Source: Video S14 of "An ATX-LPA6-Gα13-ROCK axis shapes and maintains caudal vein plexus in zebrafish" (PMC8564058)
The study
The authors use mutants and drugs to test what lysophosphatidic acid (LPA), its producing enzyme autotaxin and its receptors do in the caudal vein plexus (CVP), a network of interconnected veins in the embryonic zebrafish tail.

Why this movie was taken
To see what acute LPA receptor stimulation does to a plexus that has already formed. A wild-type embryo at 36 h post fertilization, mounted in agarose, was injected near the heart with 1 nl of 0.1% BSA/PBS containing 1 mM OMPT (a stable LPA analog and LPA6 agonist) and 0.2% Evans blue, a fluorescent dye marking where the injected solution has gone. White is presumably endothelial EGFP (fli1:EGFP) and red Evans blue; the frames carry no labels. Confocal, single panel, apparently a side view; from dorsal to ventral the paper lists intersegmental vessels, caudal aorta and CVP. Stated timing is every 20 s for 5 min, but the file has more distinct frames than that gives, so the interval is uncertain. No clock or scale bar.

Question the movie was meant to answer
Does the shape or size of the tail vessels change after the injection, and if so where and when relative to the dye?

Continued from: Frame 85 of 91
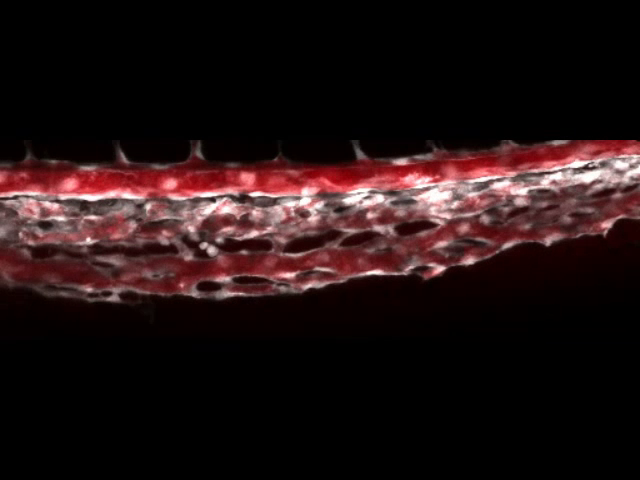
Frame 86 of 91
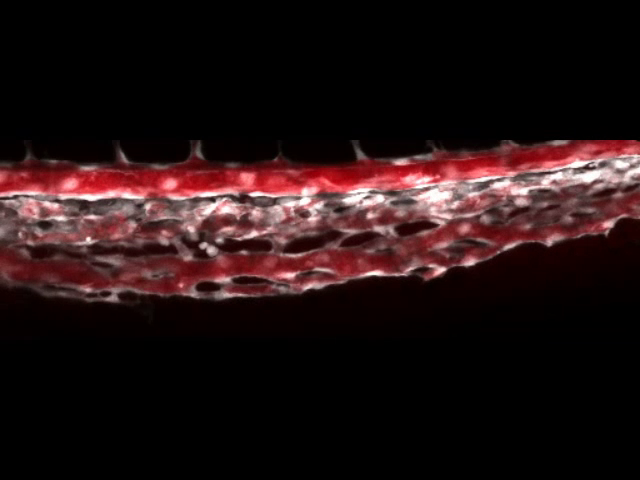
The plexus stays strongly narrowed, but its main vein opens slightly again as the dye supply to the tail goes on rising. The ventral wall makes a second small step away from the aorta along the whole tail, and the islands follow by less; together the two steps return about a twentieth of the earlier inward wall movement.

Evans blue brightens along most of the aorta, a third consecutive rise between distinct samples, and at least as strongly in the ventral vein, as expected if dye-rich blood turns back into the veins; the dorsal channels hardly change. EGFP in the walls stays similar, so a general brightness change is unlikely. This supports renewed delivery or recovering output and makes a stopped heart unlikely; dye level does not measure flow or pressure.

If pressure is recovering, a passively deflated vein should reopen freely, so the very small return suits endothelial tension still holding the wall, probably through LPA6 and Rho–actomyosin. A small recovery of pressure would look the same. The main veins stay open, with no local leak.

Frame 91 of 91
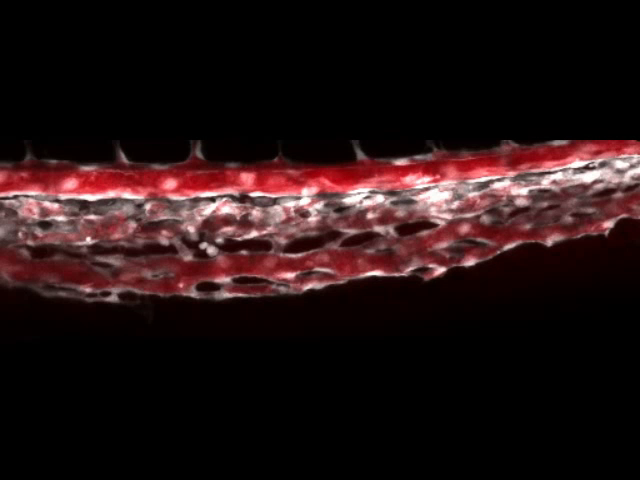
The plexus ends the recording still narrowed: the last frame holds the same time point, with the ventral wall, its pointed tips, the tissue islands and the dye all as in the previous frame. Counting one sample per six frames at 20 s gives the stated 5 min. The ventral wall made about 70% of its movement in the first minute, after dye had already reached the tail, and settled by about three and a half minutes; only a twentieth or so of the movement had been regained in the last distinct sample.

Evans blue in the aorta and ventral vein stands above its low point, so the tail is still being supplied. Because this is a repeat, it cannot show whether the slight reopening continues.

A fast, lasting, mainly venous narrowing suits LPA6-driven Rho–actomyosin tension in the endothelium, but receptor dependence, contractility and venous pressure are not measured here. The vehicle-injected embryo narrows only about half as much at 60 s and regains most of it, which makes a pure injection effect unlikely; a flow measurement would help exclude deflation. The main veins never close. No local leak appears, but the islands keep a faint diffuse dye haze that vehicle islands mostly lack.

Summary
The caudal vein plexus returns tail blood to the heart through thin-walled veins, whose shape reflects blood pressure, endothelial tension and the tissue islands between channels. Evans blue already filled the aorta and ventral vein in frame 1 and had entered the dorsal meshwork by frame 7 (20 s, with six frames per 20 s sample), when the veins had begun to narrow. The plexus narrowed in steps, fastest by frame 13 (40 s); about 70% of the ventral wall's movement was done by frame 18 (60 s) and about 85% by frame 26 (100 s). Ventral vein and meshwork both flattened, while the mid-tail aorta lost only about a tenth of its width. The wall settled by about 220 s. Dye in aorta and ventral vein fell until then, then rose together in frames 74 to 86, as the wall returned by about a twentieth of its movement. The main veins stayed open to the end (5 min). The speed and persistence fit LPA6 signalling through Rho–actomyosin, known from cultured endothelium [PMC4657331], but contractility was not measured. Low venous pressure could look similar.

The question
Yes: the tail veins narrow after injection. Frames 1 and 26 show this best; frames 7 and 13 time the onset, frames 55, 74 and 91 show persistence. At its narrowest the whole plexus is about a quarter less deep, the mid-tail ventral vein about a third. Narrowing follows dye arrival within tens of seconds and outlasts the dye's peak. The vehicle-injected embryo, which has a pre-dye frame, also narrows, but only by about a tenth at 60 s, and it regains most of this by 3 min. Part of the early change may thus be an injection effect; the size and persistence are specific to the OMPT embryo, with one embryo of each seen here. Timing and cause remain partial: there is no pre-injection baseline, vessel details over the aorta differ between frames 1 and 26, so a small focal shift or rotation may contribute, and flow is not measured. The late filling of the dorsal meshwork needs no constriction, since the vehicle embryo also fills its ventral vein first. Receptor mutants and flow measurements are needed.

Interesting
1. Several islands between channels open up and round as the veins narrow, from slits in frame 1 to ovals by frame 26, one by about half in area. Endothelium may be retracting around them, or lower venous pressure may be releasing them. The change is fairly certain, though a focal shift may exaggerate it; its cause is uncertain. Volume imaging with a myosin reporter, with and without ROCK inhibition, would test this.
2. A faint dye haze builds inside the islands until about 100 s, to three times its starting level, and stays as the vessels fade; clean islands in the vehicle embryo stay nearly dark. Endothelial contraction may let dye leak, since LPA raises permeability through LPA6 in culture [PMC4657331], or out-of-focus dye may overlap the islands. The haze is certain, leakage only possible, partly because this embryo carried more dye. Matched doses of a large inert tracer would test it.
3. In frames 80 and 86 the main vein reopens slightly as aorta and ventral vein brighten, while the dorsal channels do not follow. Recovering heart output may push against still-contracted walls, or tension may be easing. I am fairly sure of the movement, though it is small, but not of its meaning. Simultaneous heart-rate and flow imaging over a longer time would test it.

